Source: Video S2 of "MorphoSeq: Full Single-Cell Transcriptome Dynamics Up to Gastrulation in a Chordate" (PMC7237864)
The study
The authors combine single-cell RNA sequencing with light sheet imaging of early embryos of the ascidian Phallusia mammillata, a transparent marine chordate, to link each cell's gene expression to its position, shape and lineage.

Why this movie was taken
It is part of the basic live imaging of normal development, used for segmenting and tracking cells. Eggs were injected before fertilization with mRNAs encoding PH-Citrine, which marks cell membranes (here green), and H2B-mCherry, which marks nuclei and chromosomes (here red). No experimental perturbation is described for this movie. Embryos were filmed in artificial sea water on a multi-view light sheet microscope (MuVi-SPIM), with image stacks every 1 µm in depth, taken every 2 min. There is a single panel, with no printed clock, scale bar or labels. The viewing side of the embryo, whether each frame is a projection or a section, and the exact stages at the start and end are not stated for this file.

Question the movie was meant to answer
How do the number, position, size and shape of cells and nuclei change over time in the early embryo?

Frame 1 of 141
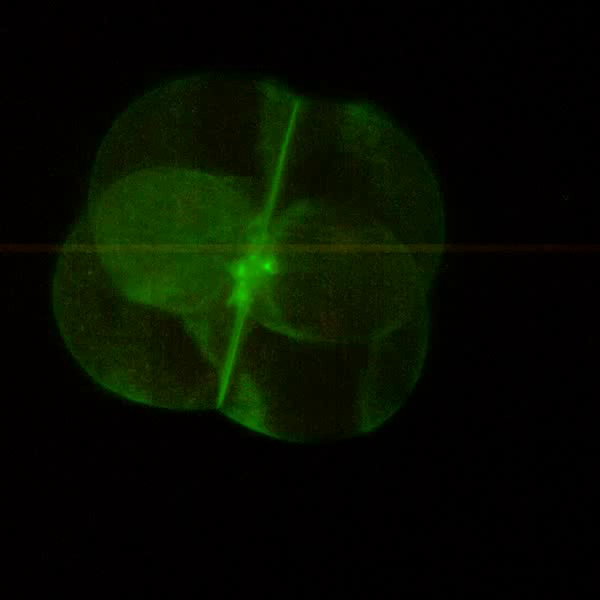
This is a *Phallusia* embryo in early cleavage, when a single large egg is being partitioned into ever smaller cells with almost no growth. In ascidians the division pattern is nearly invariant and bilaterally symmetric: the first cleavage normally separates the left and right halves, and maternal determinants plus signalling across cell contacts then set the fates. Because inducing signals depend on which cells touch, and over how much area, cell geometry is part of the developmental program. The movie will follow that geometry in an unperturbed embryo, with PH-Citrine outlining membranes and H2B-mCherry marking chromatin.

The embryo now has only a few big, rounded blastomeres, bulging outward with deep clefts between them. A long, straight PH-Citrine interface divides it in two; it is probably the first-cleavage plane, and so the future midline, seen edge-on. A disc-shaped contact on each side of it fits the second-cleavage plane seen face-on, which makes this a four-cell embryo whose sister cells, one behind the other, have only partly spread against each other. PH-Citrine is concentrated where the blastomeres converge at the centre, probably in folded or closely apposed membranes, with midbody remnants another possibility. H2B-mCherry gives at most four very faint, diffuse patches, two on each side, as expected for four interphase nuclei that have imported little of the newly translated reporter.

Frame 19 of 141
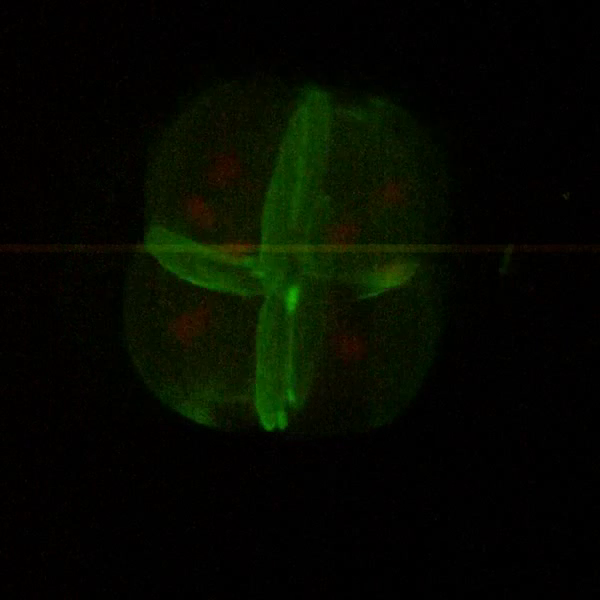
The blastomeres have gone through adhesion and then another synchronous cleavage, from four cells to eight. Over the first part of the interval, the disc-shaped contacts on either side of the midline broadened and the outer clefts became shallower, so neighbours spread against each other, probably as cortical tension relaxed at their contacts. The cells then bulged again, consistent with mitotic rounding. New PH-Citrine partitions appeared almost together in both halves and deepened toward the midline, forming a cross. This bilateral timing is expected of early cleavage, where maternal stores drive the cycles. In ascidians the third cleavage separates the animal from the vegetal cells, so the new partitions probably lie on that boundary.

H2B-mCherry now marks eight chromatin masses, four on each side of the midline, as daughter nuclei re-form; sister pairs cannot be assigned. Their signal rises over the following minutes of re-formation, consistent with import of the reporter. The midline interface broadened from a line to an ellipse, probably because the embryo rolled rather than because that contact grew.

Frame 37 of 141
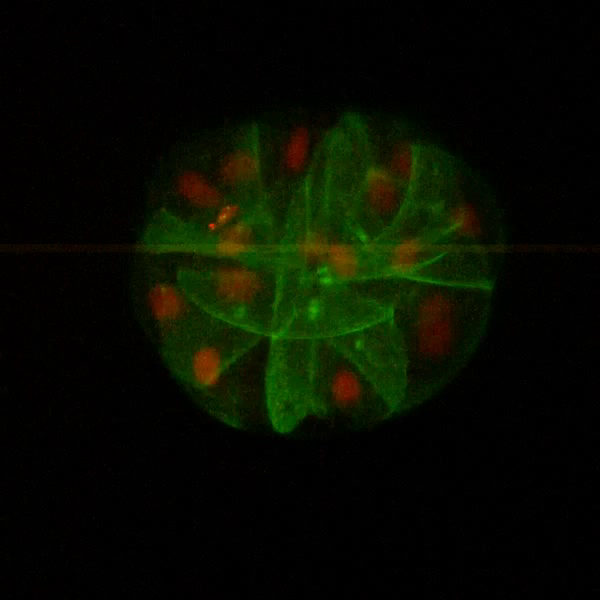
The embryo has completed another near-synchronous cycle, probably from eight to 16 cells. After the last cleavage eight rounded H2B-mCherry nuclei swelled. Their chromatin then condensed into small, speckled masses and separated, and within about 6 min new PH-Citrine partitions cut through both halves. Roughly 15 nuclei are now distinguishable, with some perhaps overlapping.

The blastomeres bulged apart at cleavage with deep clefts, then within about 10 min flattened together into a nearly smooth sphere. This repeats the earlier round-then-adhere cycle: probably high mitotic cortical tension, followed by relaxation and spreading of contacts. A curved interface now crosses the midline beneath the upper tier of cells; it is probably part of the contact between animal and vegetal tiers. In ascidians, contacts formed around this time determine who receives FGF and ephrin signals.

Nuclei are brighter than one cycle ago, suggesting continued translation and import of H2B-mCherry. A small, compact, bright H2B body could be a polar body, which would mark the animal side, but debris is possible.

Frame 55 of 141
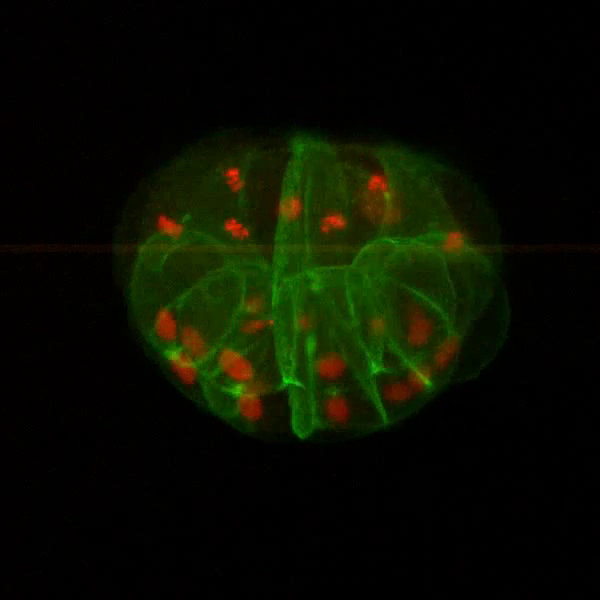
The embryo has lost its division synchrony: one half divided while the other stayed in interphase. H2B-mCherry nuclei first swelled across the embryo, then chromatin in the lower half condensed, separated in anaphase and re-formed as paired daughter nuclei within about 16 min, while the upper nuclei stayed large and round. The new daughters bulged up as rounded cells into the interphase half, then flattened together. Chromatin in most upper cells has now condensed into compact clumps, about 16 min after the lower cells did, so they are entering mitosis.

I count about 14 lower nuclei and seven or eight upper ones, fitting a 24-cell state. In *Phallusia*, nuclear β-catenin in vegetal cells of the 16-cell embryo drives this asynchrony, so that vegetal cells divide before animal cells (PMC5319837); the lower half is therefore probably vegetal.

The curved interface between the dividing and non-dividing halves is then the animal–vegetal boundary, which supports the tier reading. The compact H2B body drifted from the late-dividing to the early-dividing half, so it is a poor animal-side landmark.

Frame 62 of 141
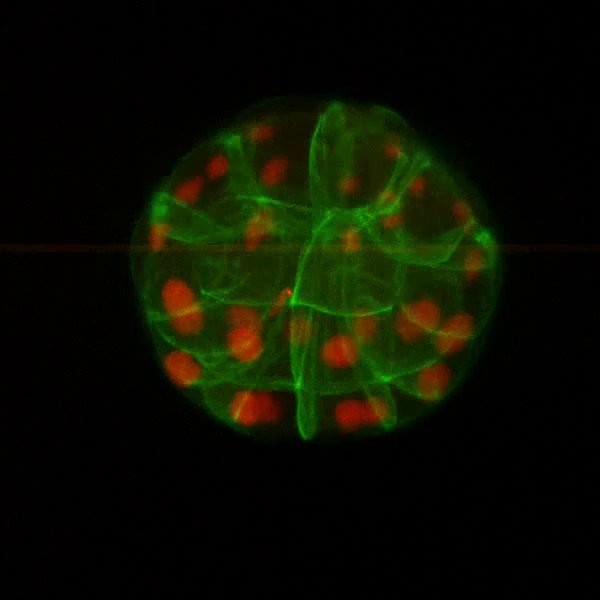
The late-dividing upper half has completed its round of division, bringing the embryo to about 32 cells. Its condensed H2B-mCherry chromatin held for several minutes, then separated into paired small masses within about 4 min, and these decondensed into about 14-15 small nuclei. The lower nuclei stayed in interphase and swelled, consistent with continued nuclear import; their larger size probably reflects a head start of about 16 min. That offset is a substantial part of one cycle, yet the two halves have now undergone the same number of divisions.

PH-Citrine partitions appeared among the upper cells, which bulged into lobes and are only beginning to settle back. The boundary with the lower half became straighter and lay deeper toward the lower cells, whose domed tops are gone. Stiff mitotic cells probably pressed into relaxed interphase neighbours, although embryo roll may contribute; atomic force measurements in another ascidian study found that cells of both hemispheres stiffen at division (PMC7966737). In ascidians at 32 cells, the area of contact with FGF-expressing vegetal cells helps determine which animal cells become neural, so this boundary matters for fate.

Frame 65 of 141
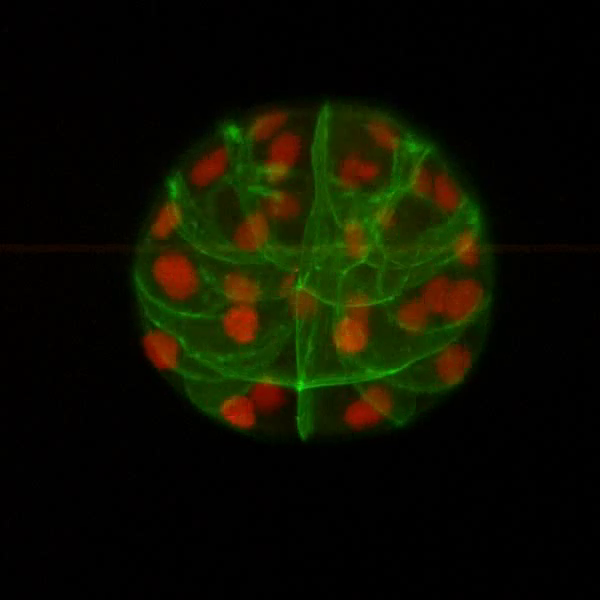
The newly divided upper cells are rebuilding interphase nuclei while their neighbours spread back into full contact. Over about 6 min their H2B-mCherry masses swell from small, compact bodies into larger, brighter nuclei. Import through re-formed nuclear envelopes, together with chromatin decondensation, would produce this. I still count about 14 in this half, so nuclei grow but cells do not divide. The lower nuclei remain large and change little, so the cell-cycle offset persists.

The upper cells lose their remaining domed lobes and the embryo becomes a smoother sphere. As they settle, the kinked PH-Citrine midline straightens and some interfaces shift, leaving small polygonal contacts near the centre. Falling cortical tension and spreading adhesion probably drive this, though a slight embryo roll also alters which contacts are seen. If these contacts are real, daughters are still establishing the neighbours with which they will exchange signals.

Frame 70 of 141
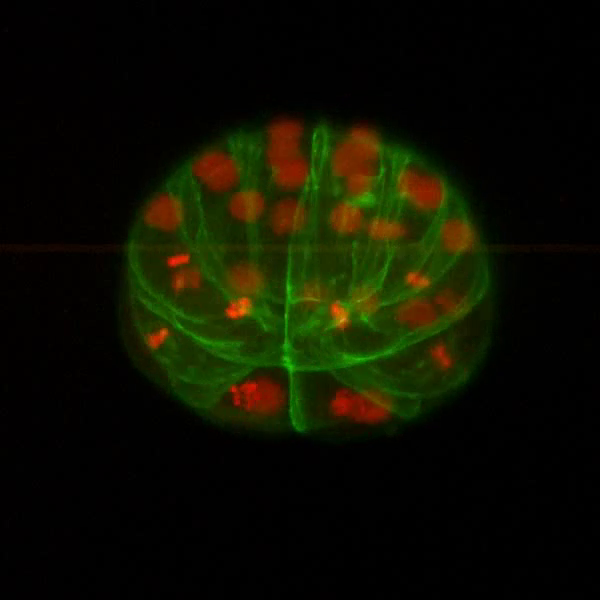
The early-dividing, probably vegetal, half is entering its next mitosis, about 26 min after the upper half began dividing. Its swollen H2B-mCherry nuclei condense into speckled clumps, and the leading ones compact into bars about 2-4 min later, as expected when Cdk1 activity drives condensation and spindles align chromosomes at metaphase. No clear anaphase or new PH-Citrine partition is visible, so cell number has not risen. The half's previous entry was about 42 min earlier.

Entry is staggered but roughly mirror-symmetric: the left-hand cells lead by about 2 min, then matching cells on the right follow. The pair nearest the lower end is only now condensing, and some neighbours keep round interphase nuclei. Lineage-specific timing probably explains this.

The upper nuclei swell and stay in interphase, while long, smooth PH-Citrine interfaces now converge toward the centre. The small polygonal contacts I noted earlier vanished within about 2-4 min, so they were probably transient folds or a view altered by embryo roll rather than lasting neighbour relationships.

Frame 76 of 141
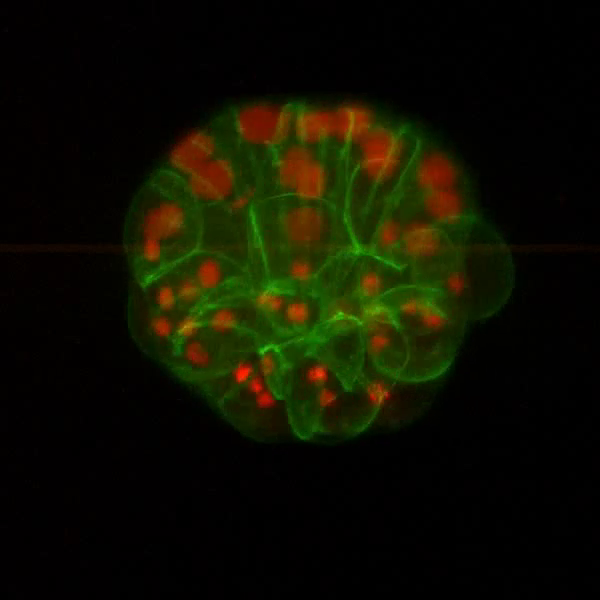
The early-dividing, probably vegetal, half completes chromosome separation and cytokinesis in a staggered wave, while the upper half stays in interphase with large round nuclei. Lateral cells enter anaphase first, cells beside the midline follow within about 2-4 min, and the cells nearest the lower end separate their H2B-mCherry chromatin last, about 6 min behind. Roughly 22-24 small daughter masses now occupy the lower half; with about 14-16 upper nuclei, the embryo is probably near the 44-cell stage known in ascidians.

As chromatin separates, the smooth lower surface breaks into lobes, PH-Citrine partitions multiply and the lower midline becomes zigzag. Dividing cells dome up against the interphase half, the reverse of the animal round just before, which supports stiff, rounded cells deforming softer neighbours.

Dividing cells lay on both sides of the long curved interface low in the embryo, so that interface probably separates two groups within the vegetal half; the animal–vegetal boundary lies above it, between dividing and interphase cells.

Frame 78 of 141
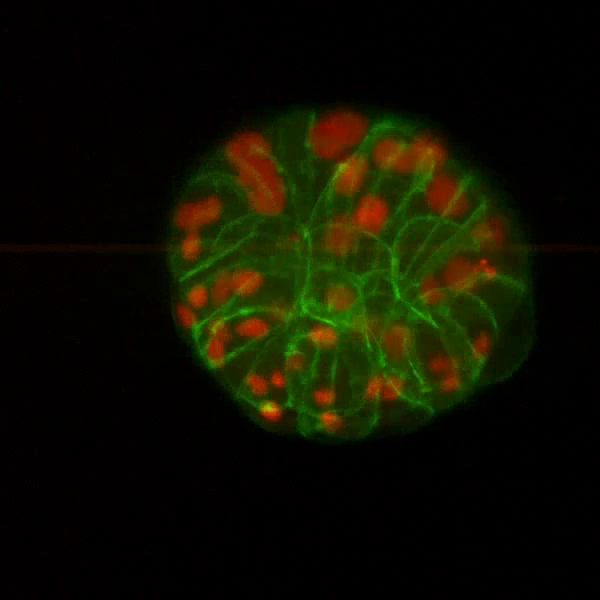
The newly divided, probably vegetal, cells are leaving mitosis: they rebuild nuclei and spread back against their neighbours. Laterally, the H2B-mCherry masses enlarge into smooth oval nuclei within about 4 min, consistent with chromatin decondensing and nuclear import resuming. At the lower end, which divided last, the masses remain smaller and more compact, though rounder and less intense than before. The staggered entry into mitosis is therefore carried through to exit. The upper nuclei stay large, but small bright specks have just appeared on a nucleus at the right flank near the border between the halves, probably the first condensing chromatin of the next round. I see no new anaphase.

The lower lobes merge into a nearly smooth outline and the bulging lateral cell sinks back toward the embryo surface, mostly in the second 2 min. Straighter, longer PH-Citrine interfaces now fan through the lower half. Falling cortical tension and renewed adhesion probably drive this, as in earlier rounds. The embryo also shifts and rolls here, changing which nuclei and contacts overlap, so individual interface rearrangements cannot be read as neighbour exchange.

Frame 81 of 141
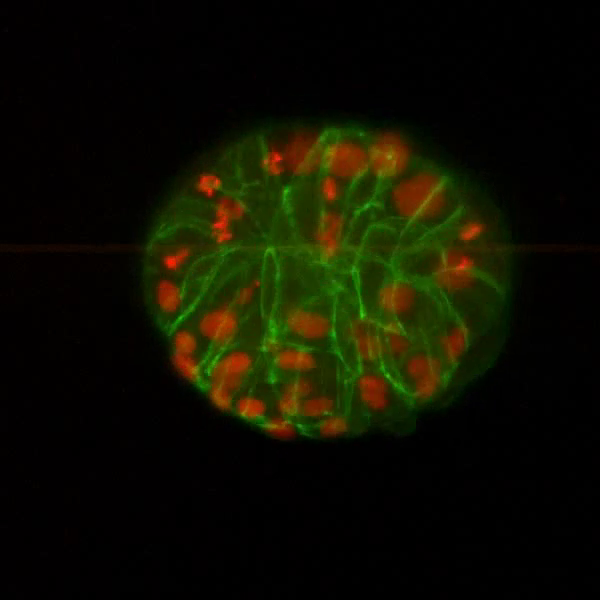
The late-dividing, probably animal, upper half is now entering mitosis, about 50 min after its previous entry, while the lower half moves further into interphase. Condensation starts at the right flank, near the border with the lower half, where two nuclei become bright, speckled clumps within about 2 min. Several upper-left nuclei, still broad at that point, then turn into small, bright, speckled H2B-mCherry clumps in the next 2 min, while one right-flank clump tightens into a bar. This is the condensation expected as Cdk1 activity rises. Several large upper-right nuclei remain round, so entry is staggered. I see no clear anaphase, so the embryo is probably still near 44 cells and beginning the step toward 64.

The lower nuclei become larger, smoother ovals, including those at the lower end that lagged before, consistent with continued decondensation and import. The two halves therefore keep their offset through another cycle.

The PH-Citrine midline now encloses a narrow loop, perhaps a gap or a contact seen obliquely. The embryo moves and rolls, so new separation between cells is not established.

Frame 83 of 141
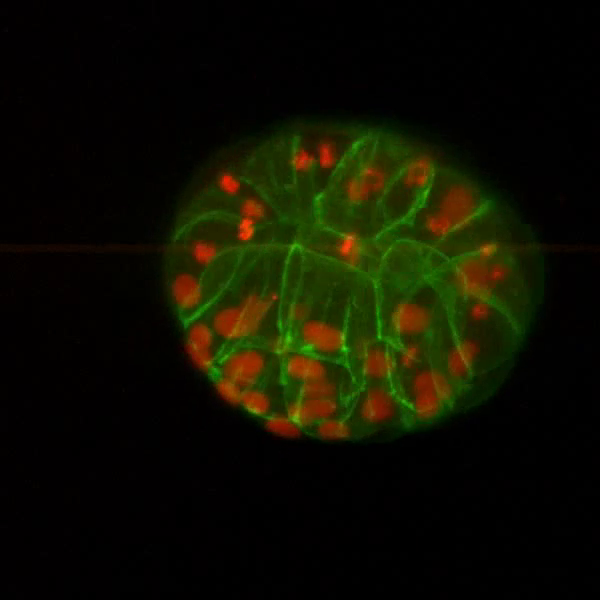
The probably animal, late-dividing half is going deeper into mitosis, and condensation has now spread to the upper-right cells that lagged before. Within 4 min, several of their broad nuclei shrink into speckled or ring-like H2B-mCherry masses, and the left-hand clumps round up into more compact bodies, probably as chromosomes congress on spindles. One upper-right nucleus still looks broad, and no pair of separating masses is clear, so entry remains staggered and cell number has not visibly risen.

The lower nuclei stay large, smooth and in interphase. One small speckled mass lies among them on the right; it may be a condensing cell at another depth.

PH-Citrine contacts around some upper-right cells become more rounded, possibly early mitotic rounding. A smooth arc now runs above most of the interphase cells, as expected if stiffening mitotic cells meet softer neighbours, but embryo movement also changes the view. The narrow midline loop persists, so it is not a momentary fluctuation, though gap and oblique contact remain indistinguishable.

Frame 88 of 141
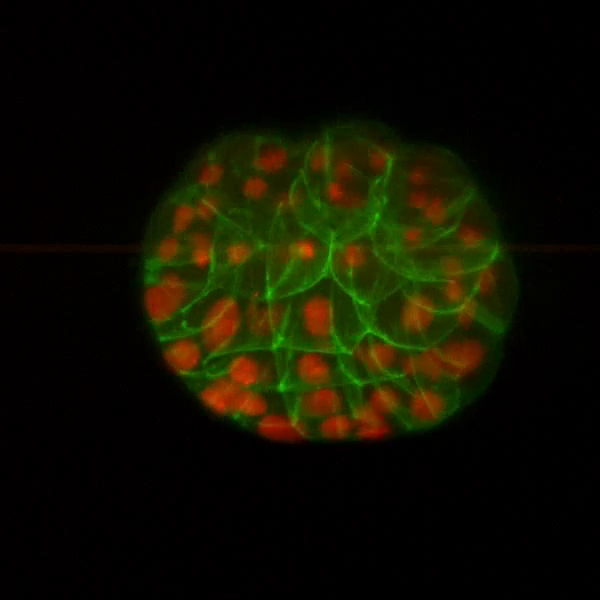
The probably animal half has now gone through chromosome separation and much of cytokinesis, bringing the embryo close to the expected 64 cells, though overlap prevents an exact count. Anaphase is first clear in the left-hand cells and spreads: one central cell holds its H2B-mCherry in a sharp metaphase plate, separates it within 2 min, and has a PH-Citrine partition between its daughter masses about 6 min after that plate. An upper-right cell still has speckled chromatin when the left-hand pairs are apart. By the end, small rounded nuclei fill this half, and the earliest are already swelling, consistent with envelope re-formation and import.

The lower nuclei stay large and in interphase. The dividing cells bulge outward into lobes and also inward: contacts that arched up from the interphase cells become arcs bowing down into them, strengthening the case that stiff mitotic cells indent softer neighbours. Embryo roll contributes too. The midline loop is no longer recognisable, so it was probably an oblique contact rather than a lasting gap.

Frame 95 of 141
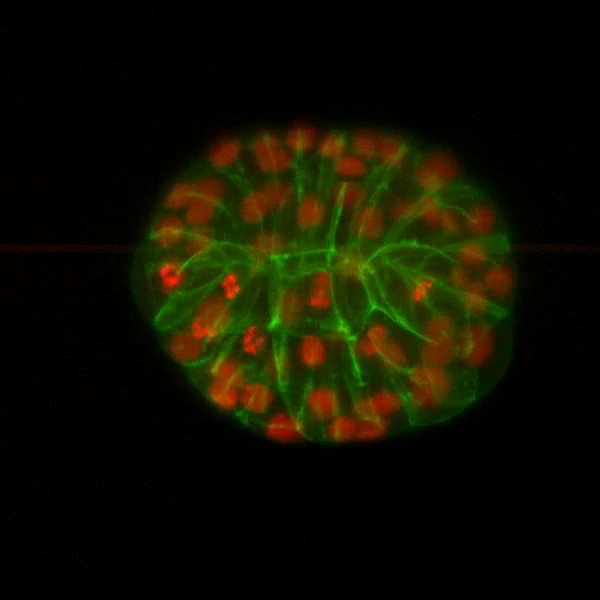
A subset of the early-dividing, probably vegetal, cells is entering mitosis again, while the upper half returns to interphase. H2B-mCherry first condenses into a speckled clump in one left lateral cell. Within 2 min, three more left-hand cells and one on the right have clumped or ring-like chromatin. This comes about 48 min after the half's previous entry, so the halves keep similar cycle lengths and their offset. Cells near the midline and lower end mostly keep smooth nuclei, and I see no anaphase. In other ascidian work, only some vegetal lineages divide between 64 and 76 cells, with endoderm lagging; these may be those lineages, but I cannot assign identities.

The upper nuclei swell steadily and their lobes merge into a smooth outline within about 6 min. The arcs that bowed into the lower cells then give way to a nearly straight central PH-Citrine interface with upward-arching flanks. Losing the indentation as mitotic rounding ends supports the tension explanation, although roll may contribute.

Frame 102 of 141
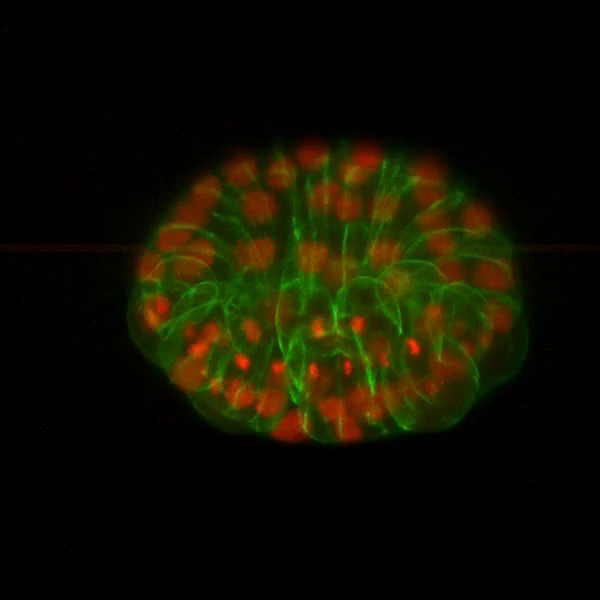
A subset of the early-dividing, probably vegetal, cells carries mitosis through chromosome separation, while the upper half and several lower-end and lateral cells keep large interphase nuclei. Cells beside the midline joined within minutes of my last note. H2B-mCherry splits first in a left-hand cell, then in its neighbours and the upper midline cell about 4 min later, with the lower midline cell last. This selective division fits the 64-to-76-cell step, though I cannot confirm a count.

Most clear pairs separate parallel to the boundary with the upper half. Spindles oriented this way would place both daughters side by side at similar distances from the animal cells. A PH-Citrine interface now lies between the upper midline daughters, consistent with cytokinesis, and several lateral and lower cells dome outward, including some not clearly dividing.

In the last 2 min the upper nuclei shift together toward the lower half and many contacts change at once. That is probably mostly embryo roll, so the flatter profile is not yet evidence of gastrulation.

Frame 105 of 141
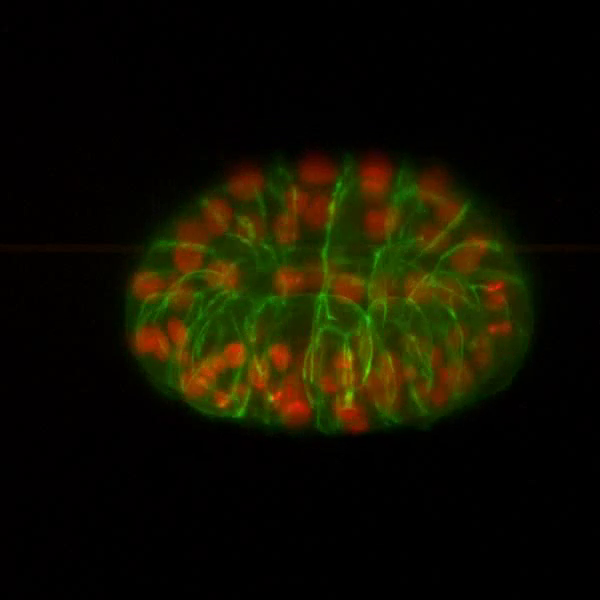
The selectively dividing, probably vegetal, cells are finishing mitosis and settling back against their neighbours. Compact H2B-mCherry masses become broader and softer over about 4-6 min, as expected when chromatin decondenses and envelopes re-form. Paired nuclei now lie close to the lower surface, while domed cell bodies extend inward toward the upper half, whose nuclei stay large and in interphase.

The outward lobes merge into a smooth lower outline, again consistent with relaxing tension and spreading adhesion. The whole embryo also becomes flatter: within 6 min its animal–vegetal profile shortens by about 8% and widens by about 3%. Tall vegetal cells with a flattening outer surface are what the first step of ascidian gastrulation produces, when endoderm cells constrict their apices before invaginating (PMC12169852). Here I cannot see apical constriction itself, and ongoing roll tilts the cells into a different view, so this reading is only probable.

Two parallel, compact chromatin bars appear late on the right flank, probably one anaphase cell. No metaphase plate was evident there 2 min earlier, so it may have rolled into view; either way, division is still under way in some lineages.

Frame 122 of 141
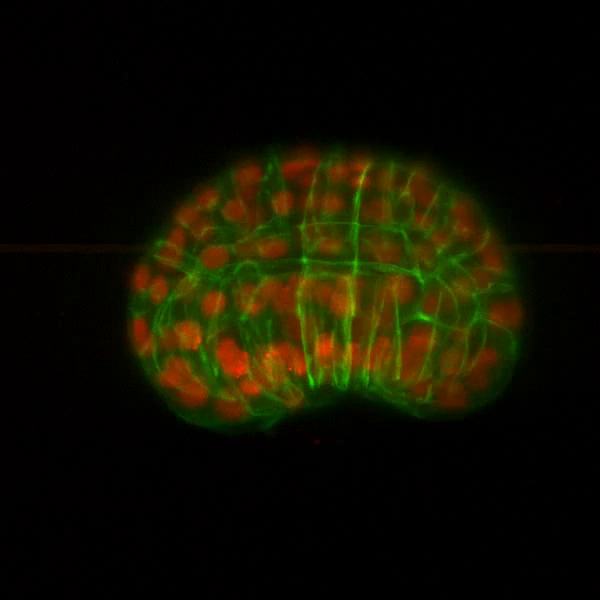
The embryo has begun gastrulation: its lower cells are folding inward, which strongly supports calling this half vegetal. The embryo flattens slightly further, and its central lower surface becomes flat as the upper half divides. It dips slightly about 16 min into the interval and becomes a clear concavity over the next 12 min, about 6% of the embryo's width deep, between two bulging flanks. The central cells are tall, and their PH-Citrine borders gather closely at the depression, consistent with wedge-shaped cells. In other ascidian work, endoderm cells first constrict their apices and then shorten to drive invagination (PMC12169852). Constriction probably contributes here, but myosin is unlabelled and roll prevents measuring shortening.

The animal half meanwhile completes another round. H2B-mCherry begins to condense within about 2-4 min, some 48 min after its previous entry, and is separating by about 10 min, with much of the left leading. Nuclei then re-form as the lobed surface smooths, placing the embryo probably near the known 112-cell stage. Most vegetal nuclei near the fold stay large and in interphase, so rounding of the vegetal cells themselves is unlikely to be shaping it.

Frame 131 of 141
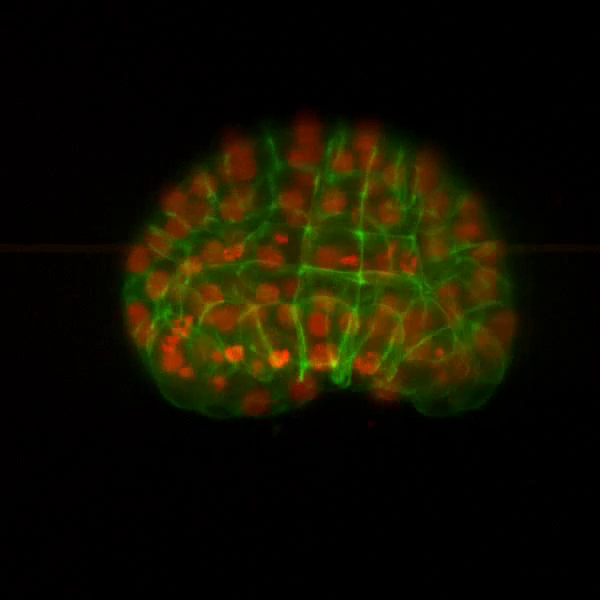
The embryo is invaginating further: its central vegetal cells appear to be shortening, while mitosis resumes around them in staggered groups. Over the first 8 min the depression deepens from about 6% to nearly 10% of the embryo's width and its mouth begins to narrow. Then cells that spanned the space between the depression and the long interior PH-Citrine interface end well short of it, beneath domed inner borders, mostly over the last 8 min. This fits the apico-basal shortening that follows apical constriction in ascidian endoderm (PMC12169852), although roll contributes to the apparent length change. The visible notch becomes shallower again as nuclei of flanking cells come to lie across part of its mouth, so the lips may be starting to enclose it.

H2B-mCherry condenses first in both flanks, about 52 min after the previous vegetal entry, and the earliest flank cells have already separated their chromatin about 8 min later. A middle row joins 2-6 min after the flanks, then cells beside the fold and a left lateral cluster condense last. Animal and midline endoderm nuclei stay in interphase. Because the fold preceded these divisions, vegetal mitotic rounding probably did not initiate it.

